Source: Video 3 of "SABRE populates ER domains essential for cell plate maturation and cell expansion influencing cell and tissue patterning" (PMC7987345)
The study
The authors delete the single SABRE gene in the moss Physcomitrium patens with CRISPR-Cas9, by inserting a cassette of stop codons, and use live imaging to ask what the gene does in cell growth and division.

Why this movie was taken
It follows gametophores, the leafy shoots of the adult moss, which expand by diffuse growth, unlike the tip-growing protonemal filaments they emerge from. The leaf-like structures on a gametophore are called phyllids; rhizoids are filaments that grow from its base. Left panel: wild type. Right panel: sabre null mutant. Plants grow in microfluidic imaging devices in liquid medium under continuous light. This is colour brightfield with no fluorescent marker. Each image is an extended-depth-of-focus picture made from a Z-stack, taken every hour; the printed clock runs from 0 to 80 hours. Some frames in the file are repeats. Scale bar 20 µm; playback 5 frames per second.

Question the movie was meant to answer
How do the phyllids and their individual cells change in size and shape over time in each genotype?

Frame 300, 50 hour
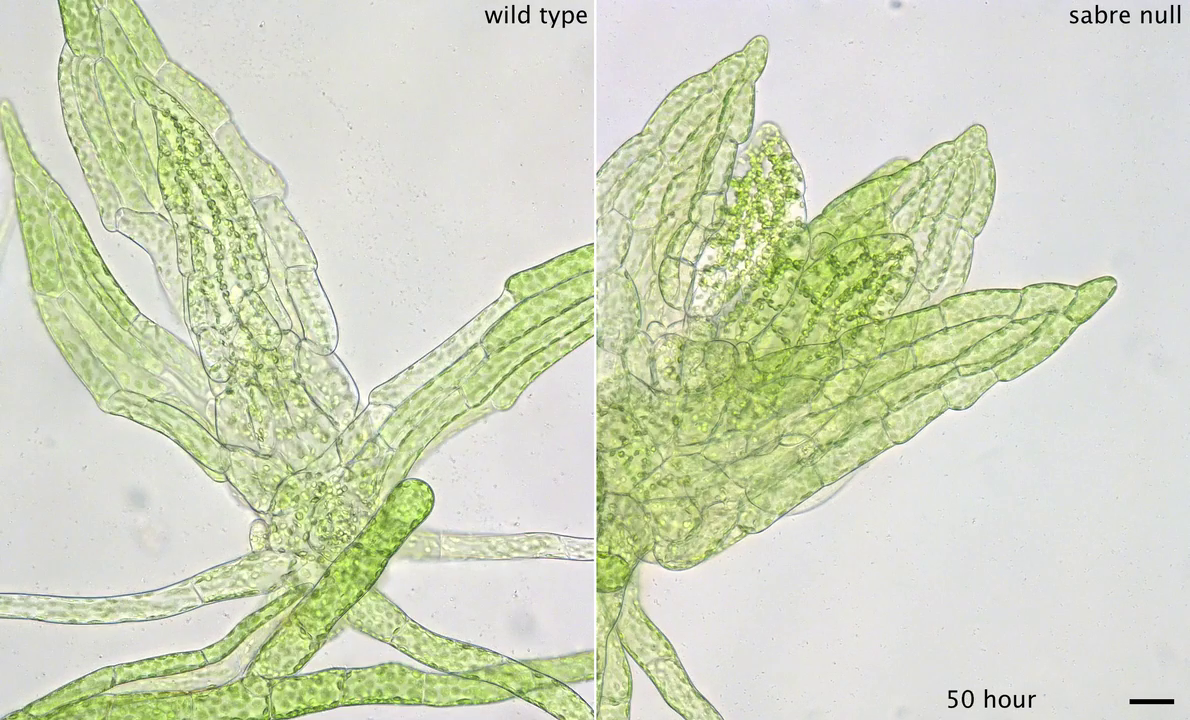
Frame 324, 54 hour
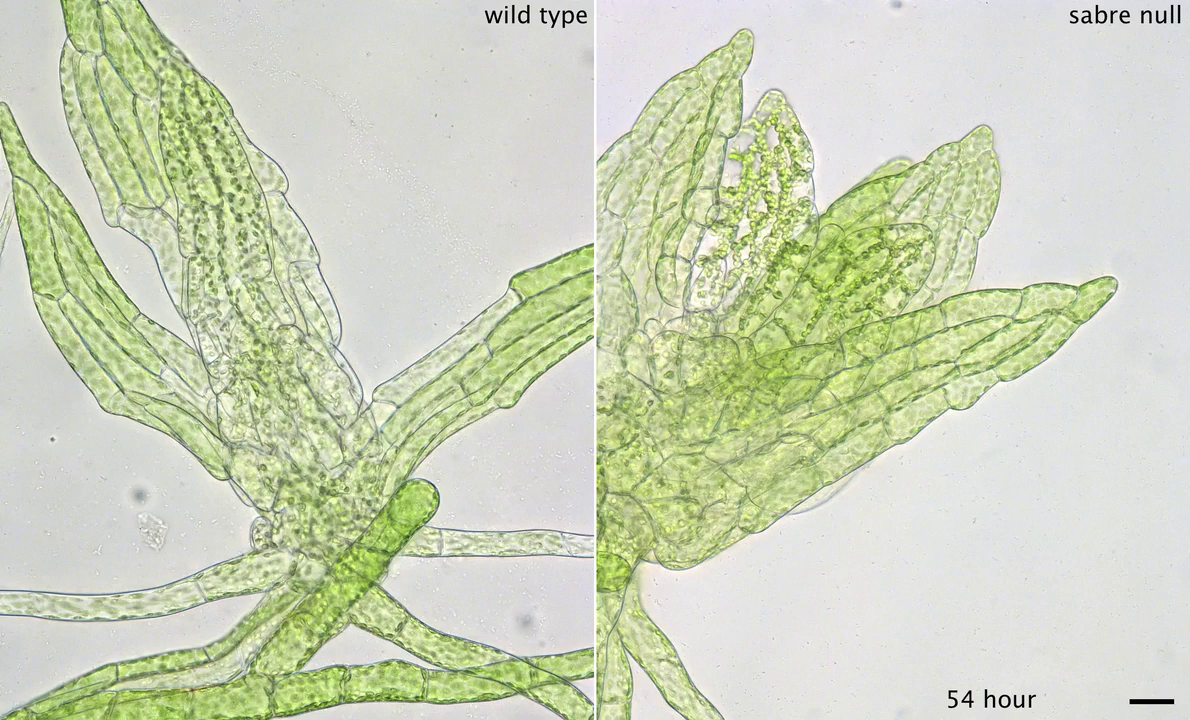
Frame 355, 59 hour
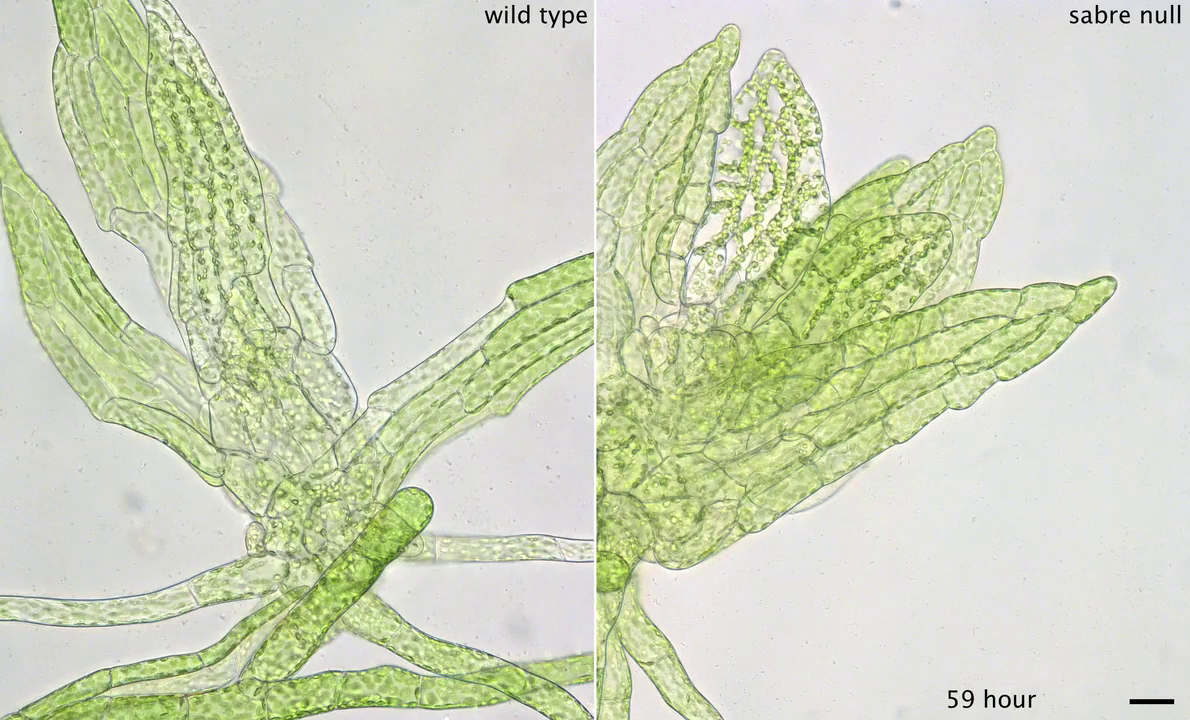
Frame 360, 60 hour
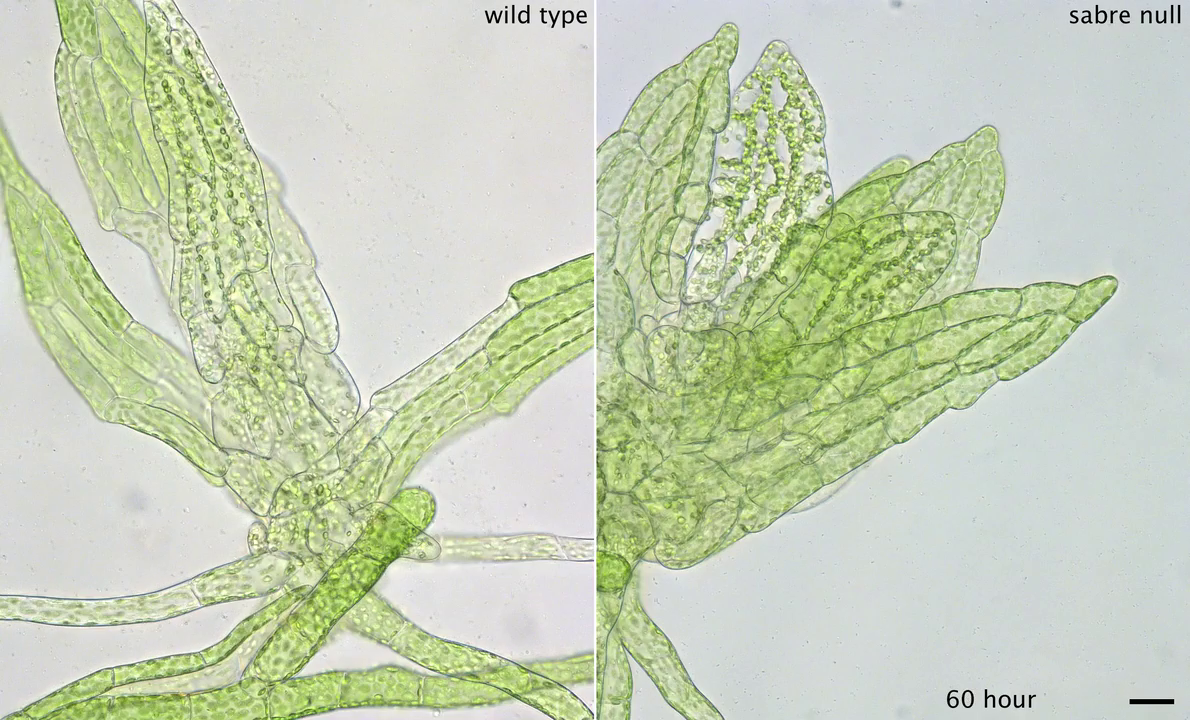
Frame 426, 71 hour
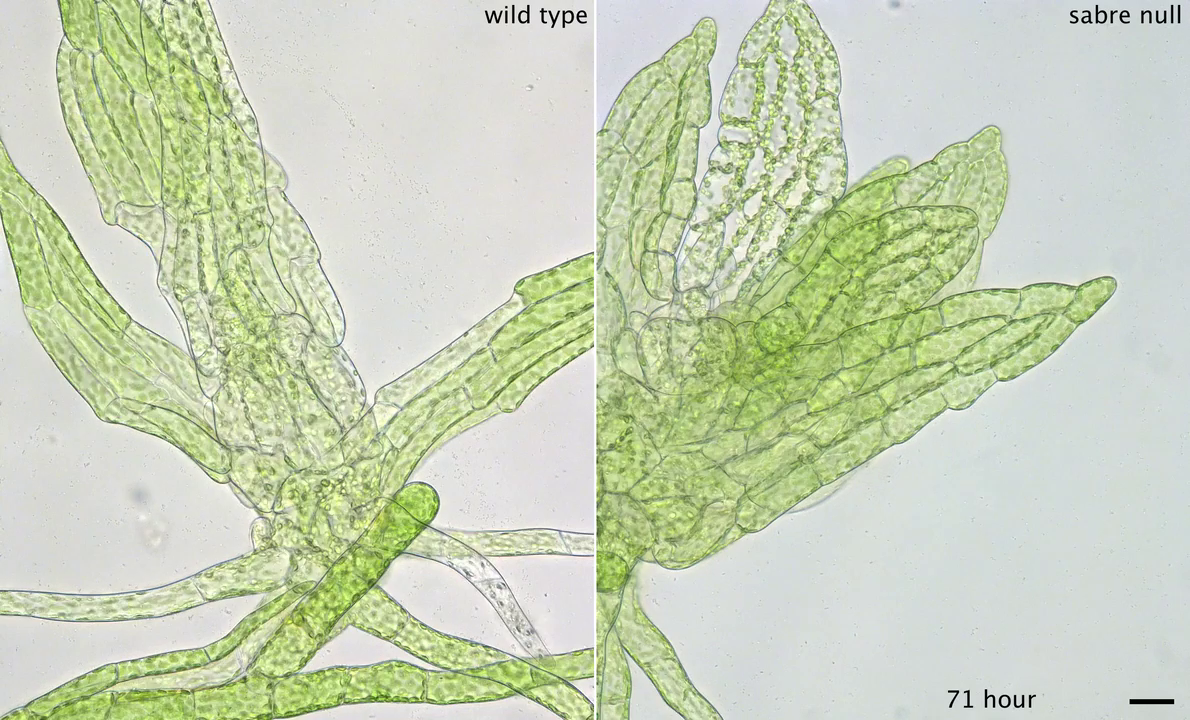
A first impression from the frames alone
Similar proportional cell elongation from different starting lengths: the mutant deficit may be set before expansion. The tracked mutant cell lengthens from about 16 to 26 µm (54-71 h) and then stops near 27 µm. The tracked wild-type cell goes from about 27 to 45 µm (50-74 h). The fold gains are nearly the same, about 1.6-1.7, although the mutant cell ends much shorter. One inference is that SABRE loss makes cells enter expansion shorter, through earlier growth or altered division timing, and does not only stop them early. This competes with a simple limit on wall yielding. Only one cell per genotype was followed, at unmatched positions and stages.

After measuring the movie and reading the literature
Equal cell stretching came from chosen start times
In the one pair of moss leaf cells compared, the equal lengthening appears only because measurement began after the normal cell had doubled; from the same 14 micrometre length both reach about 25 micrometres in about 15 hours, and then the mutant cell stops while the normal one continues.

The test that would settle the question, cell length at the last division in matched cells, could not be run. The evidence is one followed cell pair, three more wild-type cells and four more mutant cells, from one plant per genotype.

Moss leaf cells divide, elongate for a limited time and stop. The first reader found similar fold gains in a mutant and a wild-type cell and inferred that mutant cells may already be short when elongation begins. The quoted lengths are real: the mutant cell goes from 15.0 to 26.8 µm between 54 and 71 h and then stays there; the wild-type cell goes from 26 to 46 µm between 50 and 74 h. Both gain about 1.75-1.8-fold.

The windows do not start at comparable moments. The wild-type cell's end walls can be followed back to 11-13 µm at 28-32 h, and the mutant cell sits at 12-14 µm from 44 to 51 h. From 12.7 µm the wild-type cell lengthens 3.6-fold, the mutant 2.1-fold. Aligned at 14 µm, both reach 25.5 µm in 15-16 h; the mutant has then nearly finished, while the wild type takes 38 h to approach its final length. Moving the wild-type start from 40 to 62 h changes its fold from 2.5 to 1.3.

A non-basal wild-type cell also outgrows the mutant cell from 15 µm, 2.6-fold against 1.8. From about 18-20 µm, four of four wild-type cells gain 1.9-2.5-fold and three of three mutant cells 1.0-1.5-fold. A mature cell stays constant within 2 px.

Some measurements go the other way. Automatic tracking gave longer early cells, although an overlay shows that it had left the walls. A second reading of the wild-type cell was 3.7 px longer. One mutant margin cell ends at 40 µm, as long as wild-type cells, and one very short mutant cell stayed at about 9 µm, so short entry remains possible for some cells. Position is a serious confound: wild-type moss leaves grow longest at the base (PMC13082339), where the wild-type cell sat.

Entry length is therefore not supported as the reason for this pair's difference. What stops the mutant cell is untested. The source paper already attributes the deficit to restricted expansion, outlines cells from this movie and suggests an upper size limit; Figure 2 supplement 1 shows no phyllid growth. What remains new is one aligned length history per genotype. Interest is low.

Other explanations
1. Mutant cells enter expansion shorter (first reader). Decisive test, length at the last division, could not be run. For: B was about 6-9 µm when first distinguishable and ended near 9 µm; cytokinesis is delayed in mutant protonemata. Against: A and L1 leave the same 12-13 µm length; in Fig. 2C the mutant orange cell starts no shorter than the wild-type one but gains far less (by eye). About 0.15 as the main cause.
2. Position or stage. For: wild-type phyllids show a tip-to-base growth gradient with prolonged basal growth; M1 ends at 39.7 µm. Against: non-basal wild-type c and d also reach 40-42 µm; Fig. 2E-F report smaller, less elongated mutant cells at both base and tip. About 0.25 that it explains most of the A-L1 gap.
3. Foreshortening or tilt. For: phyllids rotate; A is crowded before 54 h. Against: the mature control varies by under 2 px either way. It could disturb early points but hardly a 1.7-fold difference; about 0.03.
4. Slower relative growth in the mutant. Against: 0.048/h in A, 0.036/h in L1, and equal time to 25.5 µm. About 0.05 for A; untested for other mutant cells.

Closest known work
Nearest: PMC7987345 (source, opened): same movie and deficit, attributed to limited expansion, with outlined cells. Left as new: one hourly length history per genotype, aligned by length, suggesting normal early growth and an early stop in that pair.
PMC13082339 (opened): tracked cells in wild-type and pina pinb phyllids; cells stop dividing, elongate transiently, then stop, with a tip-to-base gradient and prolonged basal growth. Explains why unmatched positions and hours mislead; the passages read do not treat sabre.
PMC8494982 (opened, passages): review; tip cells cease growth first, mature cells are larger toward the base; SABRE cited for division orientation.
PMC5787709 (abstract only): Arabidopsis root cells stop elongating at a threshold length; an analogy in another organ.
PMC3344895 (abstract only): exigua cellulose synthase mutants with small leaf cells; an analogy.

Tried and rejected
Automatic template tracking of wall junctions: it agreed for WT e, mutant M1 (from 6 h) and the mature control, but drifted on c, d, L1 and early A. For L1 and A the overlay confirmed that its upper points had left the wall, so hand picks were kept. My earlier statement that the curves overlap for 'about 19 hours' was narrowed to 15-16 h (to 25.5 µm) after realigning with the second reading. Length at an observed last division: not resolvable; the walls are already present in the earliest usable images (28 h for L1, 44 h for A). Video 1 as a replicate: too early. Searches for sabre work separating entry size from duration of expansion found none beyond the source.

